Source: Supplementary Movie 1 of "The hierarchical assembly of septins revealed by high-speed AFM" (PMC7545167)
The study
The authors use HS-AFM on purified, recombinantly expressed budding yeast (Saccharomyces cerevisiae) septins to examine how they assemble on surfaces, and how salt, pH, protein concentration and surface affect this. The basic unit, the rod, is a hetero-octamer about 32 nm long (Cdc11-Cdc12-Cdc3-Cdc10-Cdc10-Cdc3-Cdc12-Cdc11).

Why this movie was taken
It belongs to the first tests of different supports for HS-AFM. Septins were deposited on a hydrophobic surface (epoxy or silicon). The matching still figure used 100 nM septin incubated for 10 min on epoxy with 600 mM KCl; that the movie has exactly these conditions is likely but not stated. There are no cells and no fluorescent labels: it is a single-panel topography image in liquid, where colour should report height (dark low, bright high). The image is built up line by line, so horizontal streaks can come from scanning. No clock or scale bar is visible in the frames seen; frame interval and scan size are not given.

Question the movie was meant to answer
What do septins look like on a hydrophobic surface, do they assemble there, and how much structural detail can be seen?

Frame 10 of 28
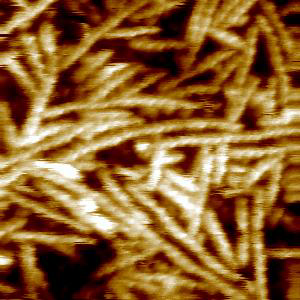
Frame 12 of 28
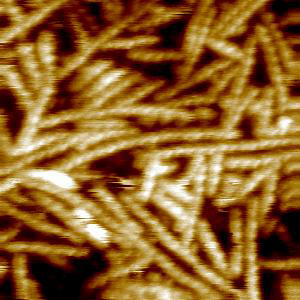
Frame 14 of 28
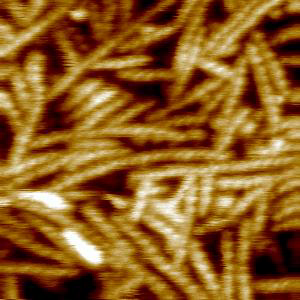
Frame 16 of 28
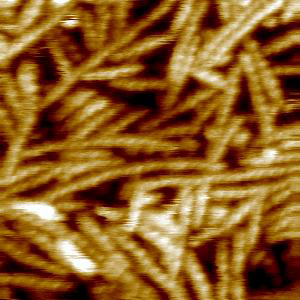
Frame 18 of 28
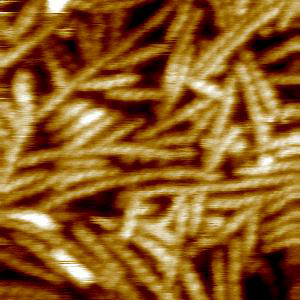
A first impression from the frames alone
Septin rods carry fixed beads whose four-bead repeat may match one octamer, giving an internal scale. The frames show evenly spaced beads along several rods. They keep their places while the scanned area drifts, which argues against scan-line noise. Earlier notes found a repeat best at four beads on five of seven long rods. By eye, four bead spacings are also about as long as the short rods with two visible ends, including the overlying rod-like particle. It is established that the octamer is about 32 nm long. I infer that each bead may be a pair of neighbouring septins and that short free rods are single octamers. This would supply the scale the movie lacks and show which long ridges are chains.

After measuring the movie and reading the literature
Beads on septin rods: real, and already published
In this movie 14 of 16 traced lines of yeast septin rods carry fixed, regularly spaced bumps, which fits the paper's own statement that each eight-protein rod shows four bumps about 8 nm apart; a pattern repeating every four bumps was best on only 3 of 7 long rods and is not statistically supported.

Yeast septins form rods of eight proteins, about 32 nm long, that join end to end. The first reader saw fixed beads along the rods, proposed that every fourth bead matches, and suggested that four beads make one octamer.

The four-bead repeat came out against the claim. It was the best repeat on three of seven long rods, where shuffled beads give 1.67 on average (P=0.22), and the pooled contrast has p=0.15. A second test was also negative. The test usually finds a modulation half as large as the normal height variation (82%) but not one of 0.3 (27%), so a faint repeat remains possible. The calibrated test cannot be run: I found no scan size.

The beads are real. After drift correction, 14 of 16 traced ridges show a stable spacing of 10.3-12.3 px. Frames 10-14 match later frames on 12 of 13 ridges in view. The match is lost when profiles slide half a bead, although single frames on four rods match poorly. The rows have gaps: 74 of 90 spacings are 9-13 px and 13 are about double. The spacing is similar on near-horizontal, oblique and steep rods while the field drifts tens of pixels, which argues against scan lines. An automatic sample of 400 ridge pieces also peaks at 11 px, and the same measurement finds no such peak in seven frames of Movies 4, 5 and 7, which may be too coarse to show it. By eye, short objects in Movies 2 and 3 are beaded.

Short rods are compatible with octamers but do not prove it. Twelve hand-picked rods measured 31-58.5 px, median about 49, against 43 px for four beads before tip broadening; ten show three or four beads. The overlying particle, one of the reader's examples, measured only 31 px.

The interpretation is probably right, mainly because the authors state it. Their supplement says the octamer is 'characterized by 4 topographic units, each of ~8 nm' and measures rods of one to four units. Their main text cites this very movie for subunits resolved along rods, and Fig. 5b plots a 32 nm repeat on mica. Taking 8 nm per bead gives about 0.74 nm per pixel and makes the curved ridge roughly four octamers long; this is inference that borrows the assignment and cannot test it. Which septins lie under each bead is untested.

What is left beyond the paper is a bead period for one uncalibrated movie. It is a sound check, not a new biological result, so I score it low.

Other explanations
1. Scan-line, feedback or compression artefact: about 0.02; beads move with the sample and have a similar period at all rod angles. Against dismissing it fully: a small 10-px bump in the screen-fixed residual.
2. One bead is one septin (about 4 nm): about 0.08; the field would be about 110 nm and 3-4-bead rods would be tetramers, though the paper rarely saw objects smaller than the rod. The movie alone cannot exclude it.
3. Beads come from crossing or underlying rods: about 0.05; isolated rods D, I and O carry the period and random traces lack it.
4. The earlier 'four-bead best on five of seven' is a selection effect of choosing among lags on few beads: about 0.7; shuffled rods reach 3 of 7 or more in 22% of trials. A weak real repeat remains possible.

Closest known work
PMC7545167 (source; opened, text passages, supplement and figures): same protein and beads; four units of about 8 nm per octamer in KCl-free buffer, and a 32 nm repeat on mica. Left over: a bead period in pixels for Movie 1, not quoted there.
PMC8099429 (opened, passages only): fly septin hexamers, 24 nm rods with subunits of about 4 nm, AFM of bundles; same spacing logic, different organism; no single-subunit beads in the passages read.
PMC10771490 (opened, passages only): yeast septin tetramer crystal structure and octamer model with alternating G and NC interfaces; structural basis for a two-septin unit, no AFM in the passages read.
PMC4653696, PMC5461111 (search abstracts only, not opened): octamer order and assembly; no AFM beads in the abstract.

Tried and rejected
Comb-based superperiod test: combs were poorly coherent (0.45-0.86), so I repeated it with lag-tolerant autocorrelation, a shuffled null and injected controls; both negative. Rod ends by half-maximum are weak where ends lie under neighbours. Movie 3 bead spacing varied too much between frames. Movie scale from Fig. 1a: field not recognised, figure file not available for measurement. Calibration and tagged or truncated octamers could not be tested. Four searches for AFM or spacing of septin subunits and one for EM repeats found nothing closer than the source.

